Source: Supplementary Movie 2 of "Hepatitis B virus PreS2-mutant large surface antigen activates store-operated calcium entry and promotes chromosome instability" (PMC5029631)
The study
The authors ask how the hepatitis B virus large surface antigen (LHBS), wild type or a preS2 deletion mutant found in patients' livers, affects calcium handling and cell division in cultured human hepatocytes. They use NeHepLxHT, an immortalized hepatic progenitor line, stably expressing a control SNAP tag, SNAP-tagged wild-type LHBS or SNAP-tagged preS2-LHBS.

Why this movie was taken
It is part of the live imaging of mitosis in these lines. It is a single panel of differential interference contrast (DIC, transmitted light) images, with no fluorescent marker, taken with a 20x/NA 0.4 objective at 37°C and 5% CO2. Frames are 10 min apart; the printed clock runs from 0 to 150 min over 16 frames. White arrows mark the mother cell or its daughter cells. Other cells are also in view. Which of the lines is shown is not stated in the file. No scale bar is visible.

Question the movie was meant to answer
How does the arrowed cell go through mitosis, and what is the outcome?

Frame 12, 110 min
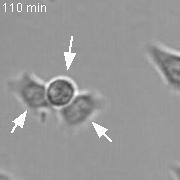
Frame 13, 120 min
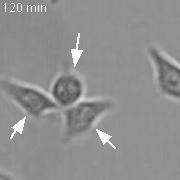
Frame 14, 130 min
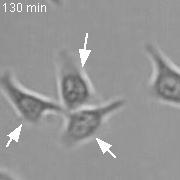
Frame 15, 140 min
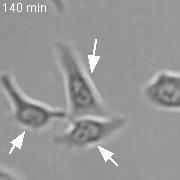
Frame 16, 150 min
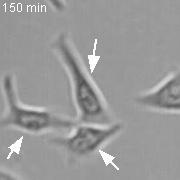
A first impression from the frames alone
Pale compartments split by dark bands persist in the late daughter. At 120 min, while still round, this cell shows two pale patches divided by a dark band. About three appear at 130 min and two at 140-150 min, whereas the left daughter seems to have one pale oval. The persistence argues against a one-frame focus effect. A lobed nucleus, two nuclei or micronuclei would fit scattered chromosomes after tripolar anaphase. Vacuoles are a real alternative. If nuclear, they would also mean the nucleus re-formed before the cell spread.

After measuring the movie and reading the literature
Split pale nucleus in one of three daughters
After one liver cell divided into three, the last daughter to flatten showed pale patches split by dark bands; this mostly looks like an ordinary nucleus with nucleoli, but its bands are deeper than in the eight other cells measured, so a lobed or double nucleus stays possible and cannot be settled without a DNA stain.

What cannot be tested comes first: nothing is stained, so neither DNA nor nucleoli can be identified, and there is one tripolar division. The supplement says the multipolar movie shows preS2-LHBS cells and the other movie control cells.

The observation holds. In the upper daughter, the last to flatten, two to three pale patches separated by dark bands are present in 4 of 4 frames from 120 to 150 min, far above the empty background. They persist through a marked change of cell shape.

Most of this is ordinary. A pale oval with dark spots is how a nucleus with nucleoli looks in these films: in the mother before mitosis, the lower sister, a bystander, control daughters, and most clearly a control neighbour that does not divide. Label-free imaging elsewhere finds nucleoli to be the densest nuclear bodies. That the dark bodies here are nucleoli is inferred. Vacuoles are unlikely, since no other candidate nucleus is visible.

One feature is less ordinary. I measured how close the dark band comes to the darkness of the nuclear rim (1 = equal), varying outline and smoothing 40 times per frame. The upper daughter has medians 0.65, 0.84, 0.70 and 0.59. All 36 comparison frames from eight other cells are lower, at most 0.53. Several results weaken this. The 140-min value depends on the outline (quartiles 0.24-0.73); single outlines in other cells reach 0.54-0.69; and simple counts of patches do not set the cell apart. The patches together are about the size of one sister nucleus, judged by hand-drawn ellipses. So a lobed nucleus, two nuclei or a large micronucleus is possible in 1 of 3 daughters, and no more can be claimed. Tripolar anaphase or the viral protein as its cause is untested.

A nucleus present before spreading is probably real but not special: control daughters show nucleoplasm and dark spots while round, 20 min after cleavage is first seen. The upper daughter cannot be timed, because at 90-100 min it overlies its sisters and images differently; a delay is not excluded.

Fig 5D shows a different multipolar cell; Fig 6 counts micronuclei in fixed cells; the text does not describe the daughters' nuclei. The nearest paper opened, PMC2289843, follows nuclei through multipolar divisions with H2B-GFP, including four nuclei from a tripolar anaphase. What would be left as new is one unmarked example.

Verdict: real pattern; most likely a single nucleus with prominent nucleoli (58%), lobed or double nucleus 30%. H2B and lamin imaging would decide. Low interest.

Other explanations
Deeply lobed nucleus, two nuclei, or nucleus plus large micronucleus (about 30%). For: median closure 0.59-0.84 in 4 of 4 frames against at most 0.53 elsewhere; at 140 min an upper-left patch is separated from a lower ring with its own dark spot; micronuclei in about 9% of the preS2-LHBS line (Fig 6C). Against: total size of one nucleus, 140-min value depends on the outline, no DNA marker, one cell.
Optical effect of a narrow, refractile cell or of compression (about 7%). For: this is the roundest, then a narrow daughter beside bright halos, which may deepen contrast. Against: persists for 30 min through a shape change; background is flat; rounded mitotic cells, just as refractile, give only 0.19-0.35.
Vacuoles (about 5%). For: pale patches alone are not specific. Against: no other pale oval could be the nucleus, and ordinary nuclei here look alike. Not tested with a marker.

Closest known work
Nearest: PMC2289843 (passages opened): H2B-GFP imaging of multipolar mitoses in HEK293; one tripolar anaphase gave four daughter nuclei after a pole divided again; anaphase to interphase took about 10-40 min. Same: nuclear outcome of multipolar division, interphase nuclei within tens of minutes. Differs: DNA is marked, no viral protein. Left as new: at most one unmarked example in a preS2-LHBS cell.
PMC6422193 (passages opened): multinucleated daughters after abortive division of cells with extra centrosomes under Aurora A inhibition; drug-induced, DNA marked.
PMC6679011 (passages opened): nucleoli are the densest bodies in live HeLa nuclei and visible without label; tomography, interphase.
PMC11169520 (passages opened): label-free nucleoli by holographic phase imaging; warns that DIC intensity is not quantitative.
PMC10602348 and PMC6721694 (passages opened): fates of multipolar divisions, no match to this pattern found. PMC2851613 (not opened, search only): micronuclei form after mitosis from lagging chromatids.

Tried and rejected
Plain peak counting: does not separate the upper daughter from the lower daughter or mother. Closure with one outline: separates it, but single outlines elsewhere reach 0.54-0.69, so I varied outline and smoothing 40 times per frame; the upper daughter stays highest in 4 of 4 frames. Late nuclear re-formation in the upper daughter: rejected as unreadable, because at 90-100 min it overlaps its sisters and its interior is 8 and 7 grey levels below background against 16-26 for theirs, which fits another height or focus. At 110 min it is as dark as usual (34 below) yet has no pale maximum, so some delay is not excluded.

